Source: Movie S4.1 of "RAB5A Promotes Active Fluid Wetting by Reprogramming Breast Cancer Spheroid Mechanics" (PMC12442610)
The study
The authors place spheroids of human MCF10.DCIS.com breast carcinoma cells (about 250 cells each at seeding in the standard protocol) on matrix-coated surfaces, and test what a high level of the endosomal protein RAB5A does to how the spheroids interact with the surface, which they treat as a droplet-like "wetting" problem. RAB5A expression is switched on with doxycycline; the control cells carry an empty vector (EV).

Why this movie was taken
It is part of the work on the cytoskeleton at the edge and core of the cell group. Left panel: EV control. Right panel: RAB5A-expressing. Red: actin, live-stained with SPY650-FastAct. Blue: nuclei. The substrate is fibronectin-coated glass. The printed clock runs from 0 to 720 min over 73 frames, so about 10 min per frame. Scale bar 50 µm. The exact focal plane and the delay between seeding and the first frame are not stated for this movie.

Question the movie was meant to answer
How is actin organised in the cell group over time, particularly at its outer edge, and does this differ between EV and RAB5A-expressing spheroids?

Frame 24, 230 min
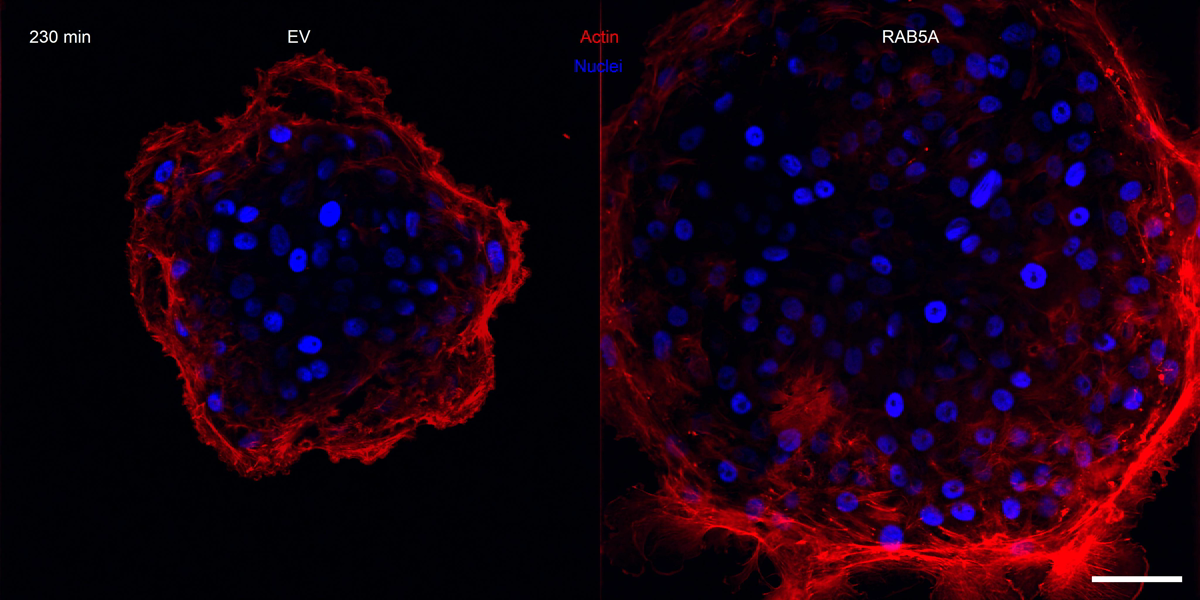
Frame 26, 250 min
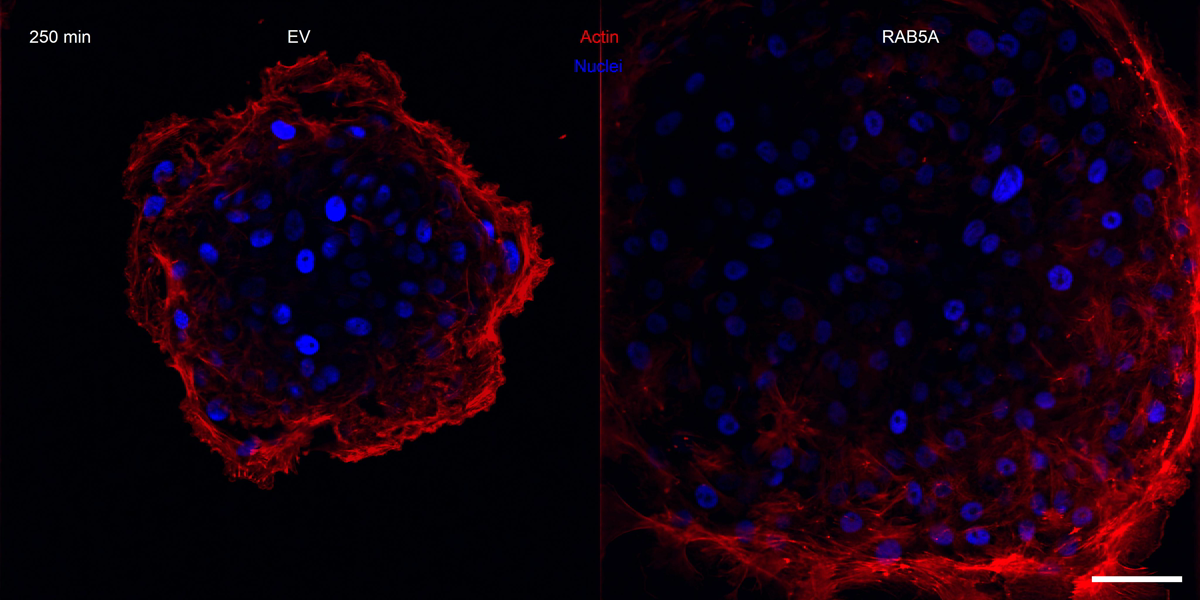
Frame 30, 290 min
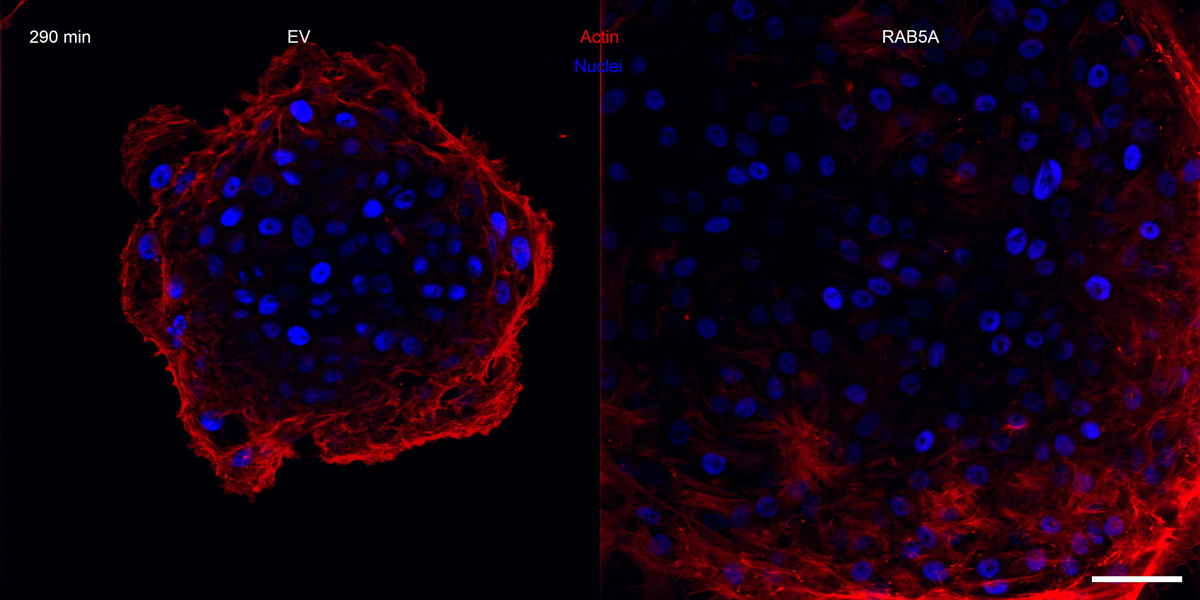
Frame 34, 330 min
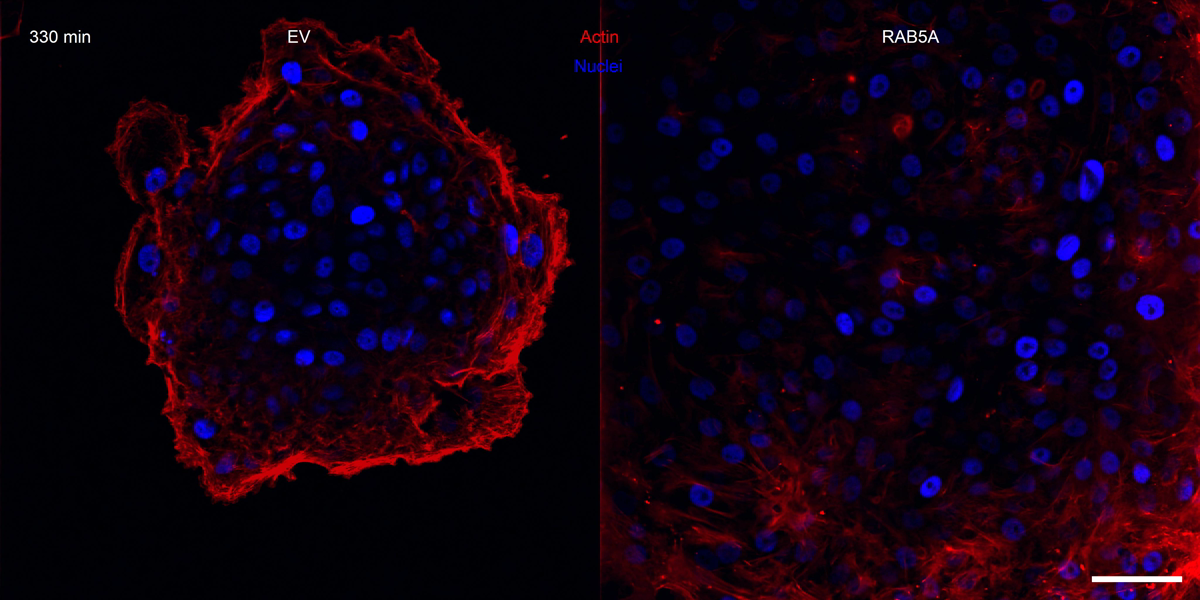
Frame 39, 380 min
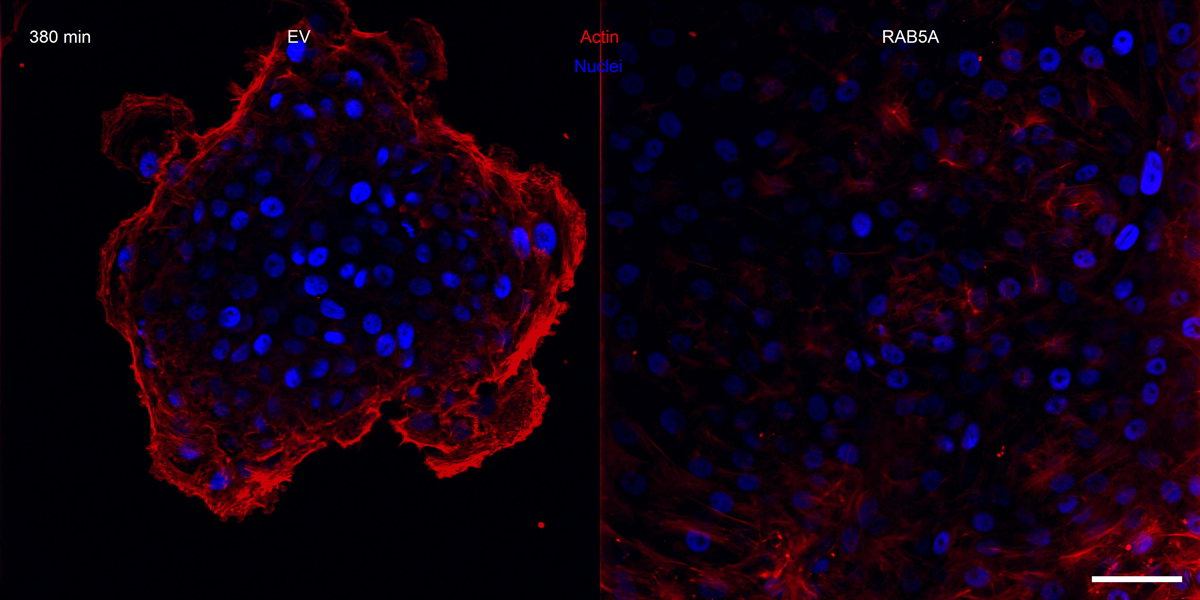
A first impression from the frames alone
RAB5A nuclei separate far more than nuclear density falls, so cells may keep inserting from above. The interval stretches in the notes (230-330 and 380-510 min) multiply to at least a twofold linear expansion, more than fourfold in area, even omitting 330-380 min. A closed monolayer would then lose most of its nuclei from a fixed field. At 430-510 min the field is still crowded, with sharp bright nuclei among blurred dim ones. The simplest inference is continuing radial intercalation of upper cells, as in epiboly, so part of the 'stretch' would be insertion rather than cell flattening. The slowdown after about 540 min could then mark exhaustion of the upper-cell reservoir. Focus drift and division are alternatives, and the interval stretches come from different sets of nuclei.

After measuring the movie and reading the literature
Upper cells keep joining the spreading layer
In one RAB5A-expressing tumour spheroid flattening on glass, the imaged layer stretched about tenfold in area but lost only about a third of its nuclei, because nuclei from higher levels kept coming into it for most of that time.

What cannot be shown comes first. This movie is one optical plane of unstated height, so it cannot tell whether a newly visible nucleus belongs to a cell attached to the glass. One test of insertion gave no support: new nuclei lie between formerly adjacent nuclei in 51 of 202 early pairs, against 47.4+-6.5 by chance. The statements below concern one RAB5A spheroid and one control.

The observation itself is right. Two methods agree that the RAB5A plane expands 9-11-fold in area between 230 and 570 min, and a synthetic warp was recovered. In a central box over 240-570 min the nuclei go from 60 to 42, where a closed layer would keep 6. Four box sizes agree. Net entry is 0.46-0.48 per nucleus per hour to 430 min, 0.14-0.18 to 570 min, and indistinguishable from zero after that. After 430 min density does fall.

The nuclei can be watched arriving. At frames 24-44, 104 of 261 new interior tracks brighten at least twofold, while 0 of 83 lost tracks fade as much; after frame 54 it is 1 of 66 and 1 of 64. One dim nucleus became as sharp as its neighbour with no mitosis. A plane inside a passively thinning stack should also lose nuclei below, so this one-way traffic suggests that nuclei collect in the lowest level (inference). Division is too slow for the rate (established knowledge).

Another movie shows the likely source: a RAB5A stack several nuclei deep that collapses between 180 and 420 min. Nuclear area is nearly constant to frame 43 and then rises by about 40%, so flattening may contribute later (inference).

The first reader's reading is thus partly supported. Upper cells very probably enter the plane. Active intercalation into the attached layer is possible but untested. The end of entry coincides with slower expansion, as the reader guessed, yet cause was not tested. The control spheroid also takes in nuclei, at 0.42 falling to 0.12 per hour, so this is not a RAB5A effect in itself.

It is mostly expected. The paper describes a 3D-to-2D transition and links a later change in motion to all cells having reached the substrate. Cell entry into a spreading film is standard in aggregate wetting, and radial intercalation is known in embryos. What remains new is the balance of expansion against nuclear number in the core, and its time course. I found no plot of it, though Fig S1 could be read only as a legend. A z-stack series with nuclei tracked to the glass would decide it.

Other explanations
(1) Passive thinning past a fixed optical plane. For: number per section stays almost constant at 240-430 min (60 to 64 while area grows 4.3x), which incompressible flattening predicts; plane height unstated; the between-neighbour test is at chance. Against: passage through a plane should also carry nuclei out below, but 0 of 83 early lost tracks fade twofold while 104 of 261 new ones brighten. Upper cells still arrive under this rival. About 0.35.
(2) Division. Against: 0.46-0.48/h needs about a 1.5 h doubling, far too fast (established knowledge), and few births start bright (21 of 139, 11 of 122). For: no division marker. Minor, <0.05.
(3) Focus or gain change. For: display brightness jumps around frames 24, 40, 44 and 51-54, and a slow focal shift cannot be measured. Against: bright-only relative counts agree (41 to 38) and entry persists over 19 frames. As sole cause about 0.07.
(4) Wrong expansion estimate. Against: two methods and a synthetic control agree. <0.05. Residuals of 12-21 px show motion is not purely affine.
(5) Cell flattening only. Against to 430 min: density hardly falls. For later: nuclear area rises about 40% and density falls after 430 min. A real late contributor.

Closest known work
Nearest: PMC12442610, the source (opened): same experiment, 3D-to-2D flattening and eventual contact of all cells. New here is only the balance of expansion against nuclear number and its time course.
PMC5691206 (opened): aggregates of S180 sarcoma cells on fibronectin; cells enter the precursor film from the aggregate ('permeation'). Same: a 3D reservoir feeds a spreading sheet. Differs: a model of entry near the contact line; here entry is spread over the core field.
PMC4893800 (opened): mouse epidermis spreads by proposed radial intercalation towards the basal lamina, fibronectin-dependent. Differs: embryonic skin.
PMC3744077 (opened): zebrafish deep cells thin with radial intercalations that go up and down at similar rates, tracked in 3D. Differs: embryo, full z-data.
PMC11908352 (opened in passages): the same cell line, IRSp53 loss and active wetting; arrivals not checked.
PMC4865533 (search listing only): amphibian radial intercalation in spreading.

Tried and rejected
The between-neighbours test first looked supportive (68 of 326 early pairs against 3 of 59 late), but with non-overlapping windows and a random-position control it is at chance (51 of 202 against 47.4+-6.5), so I dropped it as evidence. Whole-field early rates are inflated because the field corners were empty; central boxes replaced them. The first detector split nuclei at nucleoli. Births concentrated at the centre: weak, median radius 169, 148 and 179 px against 180, 180 and 184 for all nuclei. In one interval, central-box rates are noisy: 0.10+-0.15 (430-510), -0.16+-0.18 (570-650) and 0.28+-0.24 (650-710). EV side-view height was unreliable because actin hides nuclei.

